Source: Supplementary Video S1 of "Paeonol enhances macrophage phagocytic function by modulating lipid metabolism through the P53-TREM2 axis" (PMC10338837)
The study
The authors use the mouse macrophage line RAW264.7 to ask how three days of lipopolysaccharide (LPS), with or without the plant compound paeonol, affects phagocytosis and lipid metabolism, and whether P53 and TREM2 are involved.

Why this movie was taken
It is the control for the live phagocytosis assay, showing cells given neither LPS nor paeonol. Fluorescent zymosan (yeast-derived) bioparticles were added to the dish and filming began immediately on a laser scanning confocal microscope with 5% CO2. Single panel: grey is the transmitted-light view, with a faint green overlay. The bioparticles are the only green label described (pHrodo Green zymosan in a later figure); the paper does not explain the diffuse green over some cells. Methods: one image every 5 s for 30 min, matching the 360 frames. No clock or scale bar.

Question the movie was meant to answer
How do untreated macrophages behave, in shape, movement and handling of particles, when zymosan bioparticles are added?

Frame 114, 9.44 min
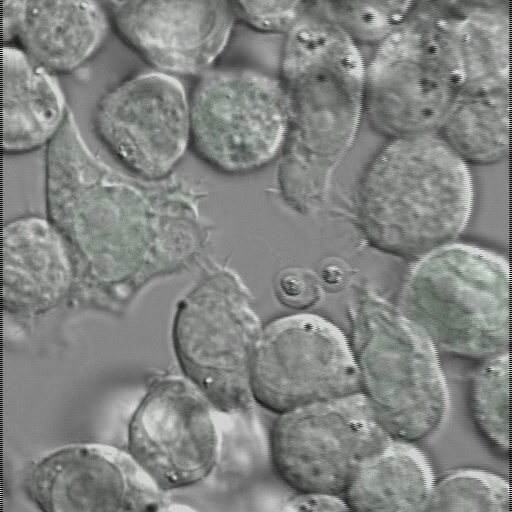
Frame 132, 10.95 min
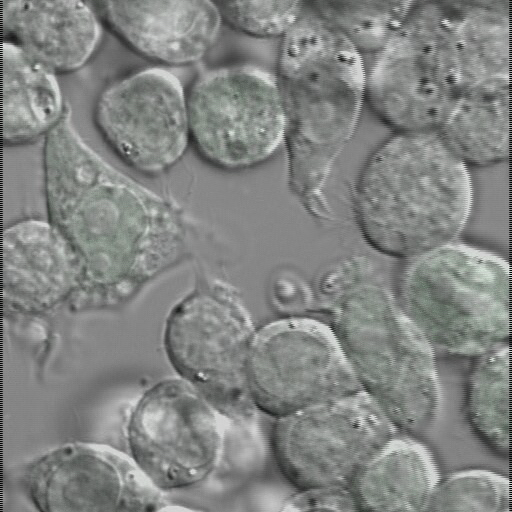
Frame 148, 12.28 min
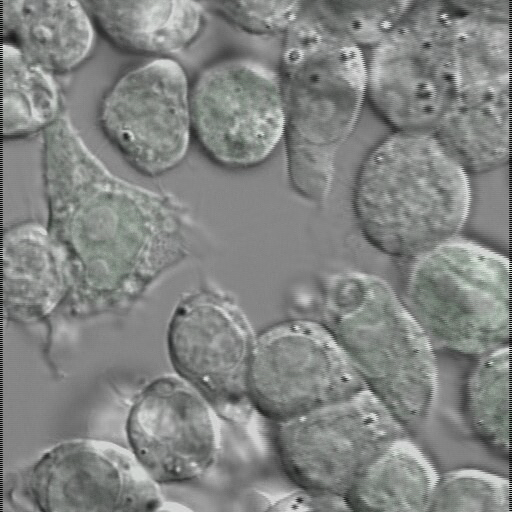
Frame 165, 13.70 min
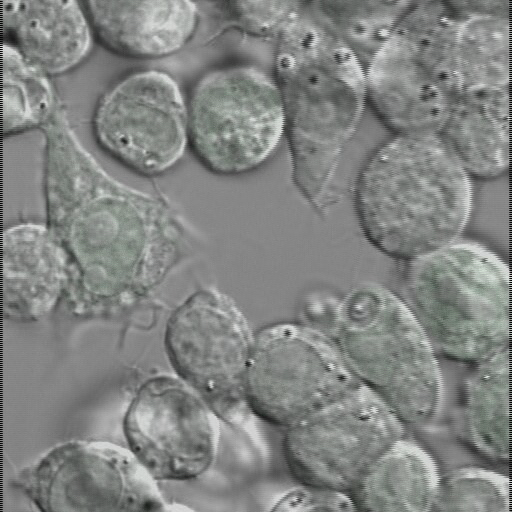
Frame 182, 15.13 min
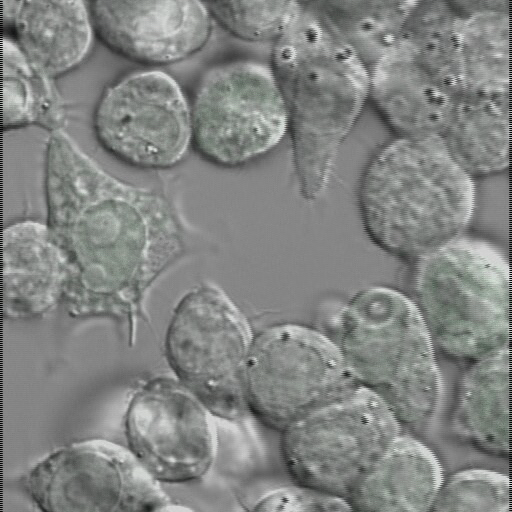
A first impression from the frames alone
A stable, label-poor, vacuole-free cytoplasmic territory persists in a cell that remodels everything around it. Seen: the sheet that draws back by about 9.4 min leaves a finely granular patch that keeps its texture and sharp boundary to 30 min, while the cell's feet, tapers and upper end are repeatedly made and lost. It looks paler in the diffuse label than the adjacent nucleus and cytoplasm, round vacuoles stay out of it, and the nuclear side next to it is bounded by a bright, fairly straight line from about 14 min. Inference: this could be a thin adherent lamella, an actin or podosome-rich zone, or a cytoplasmic domain that excludes vesicles and flattens the nucleus. Thinness alone would lower the signal.

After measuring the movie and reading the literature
A pale pocket of churning specks beside nucleus
In one macrophage, what looked like a stable granular region is a pale, sharply edged pocket whose specks largely rearrange within five seconds, which fits a fluid-filled vacuole with loose particles better than fixed cytoplasm, although no test here identifies it.

The first reader saw a finely granular, pale patch beside the nucleus of the one well-spread macrophage and read it as a stable territory of cytoplasm, perhaps a thin adherent or actin-rich zone. The tests that would name the structure (a fluid tracer, a membrane dye, depth, faster imaging) cannot be run on this file, so its identity stays inferred, and everything below concerns one patch in one cell.

The patch is real. It can be followed from about 9 to 30 min, has a sharp border, and is nearly empty of the diffuse green signal: mostly below 1 unit, against about 9 in the nucleus, 4-5 in the cytoplasm and zero outside.

The claim that it keeps its texture fails. Comparing small windows 5 s apart, after allowing for movement, the patch kept less pattern than the nucleus in 202 of 202 frame pairs outside frames 200-249, and was no better than chance in 163 of them. In frames 200-249, when it is a narrow strip, it was lower in 44 of 50 and within chance in 38 of 50. So 51 of 252 pairs do keep something, and the reshuffling is large rather than always complete. Two badly placed windows had suggested the opposite in frames 200-249; pictures showed one on the cell edge. Nucleus and perinuclear cytoplasm lose their pattern only slowly. A field of lasting adhesions should do the same, so that reading is not supported.

The patch also does not begin when the sheet draws back. A churning zone lies at the lower right of the cell in frames 57-73 and appears to shift along the nucleus into the spreading sheet. That these are one compartment is inferred, because frames 81-97 are unclear.

The best explanation, at about 60%, is a fluid-filled vacuole with loose particles. It accounts for the missing label, the sharp edge, the bright line and the reshuffling. The main rival, at about 27%, is very thin cytoplasm with a flickering surface. A thin lamella in Video3 kept 0.79-0.85 of its pattern in 4 of 4 late windows, which speaks against it, but that is another cell. Smooth vacuoles nearby carry no specks and were clearly dark in only 2 of 4 green measurements, which speaks against mine.

Two of five other movies hold a weakly similar pocket, and only one could be tested for label. The parts of the paper read do not mention it. Large macrophage macropinosomes are well known. This is probably an unusual view of an ordinary organelle.

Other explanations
1. Thin cytoplasm with fast surface flicker, about 0.27. For: specks appear in a thin spreading sheet at frames 99-108; thinness lowers green; thin edges elsewhere also read low (0.5-1.2). Against: the patch stays bounded for 20 min, and windows inside a thin lamella in Video3 keep 0.79-0.85 at 5 s in 4 of 4 late placements. That control is one other cell in another treatment and is itself somewhat lower than thick cytoplasm (0.90). My thin-sheet windows in the main movie fell on edges and do not count.
2. Stable adherent lamella, podosome field or fixed actin-rich domain (first reader), about 0.06. For: dot-like texture. Against: structures lasting longer than 5 s (established knowledge for podosomes) should hold their pattern; 201 of 252 pairs are within chance.
3. Part of another overlapping cell, about 0.04. Against: it moves and deforms within this cell's outline; no second nucleus or outline is seen.
4. Display or codec artefact, about 0.03. Against: background s.d. 0.6; nucleus stable through the same codec; no duplicated frames.

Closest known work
Nearest opened: PMC8355319 (passages), lattice light-sheet imaging of macropinosomes forming by ruffle collision in macrophages including RAW264.7. Same: cell line and ruffle-rich sheets that make large fluid compartments. Differs: the passages read do not describe moving specks in the lumen or a compartment pressed on the nucleus.
PMC9203271 (passages opened): large macrophage macropinosomes followed optically as they shrink. Same: large fluid vacuoles in macrophages. Differs: dextran-filled and measured for shrinkage; this patch lasts 20 min.
PMC9630563 (opening in search only): review of macropinosome resolution in immune cells.
PMC3609765 (opening in search only): after PIKfyve inhibition many vacuoles contained membranes and inclusions; drug-induced, in neurons.
Left as new: only one example of a churning, long-lived, label-poor pocket in an untreated RAW264.7 cell. Searches for particles moving inside macrophage vacuoles gave no direct match.

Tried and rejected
Stable texture: rejected in this patch.
Measurements that went against my reading or failed: a 23-px window gave 0.76 at 5 s because it held the bright line. At frame 240 the map gave 0.90 at the patch centre. In a check the window was set 3 px towards the edge: patch below nucleus in 215 of 252 pairs and below cytoplasm in 236, within chance in only 197, and 45 of 50 pairs above chance in frames 200-249. A check, moved further, gave 0.97; its pictures show the box on the cell edge, so both are invalid there. Corrected boxes, checked by picture, give 0.64-0.68 there, with 12 of 50 still above chance.
Averaging 8 aligned frames leaves 0.52 of contrast in the patch against 0.88-0.93 elsewhere in frames 111-130, but 0.66-0.73 later, and pure background leaves 0.43-0.57.
The smooth-vacuole control (0.92-0.95) is dominated by the vacuole's own ring. One early Video3 lamella window gave 0.98 and may hold an edge; a Video3 lower window was empty background.
Simple cup closure at frames 105-114 was my first idea; it is weakened by the churning zone at frames 57-81. Relief polarity cannot separate a dip from a low-index vacuole.

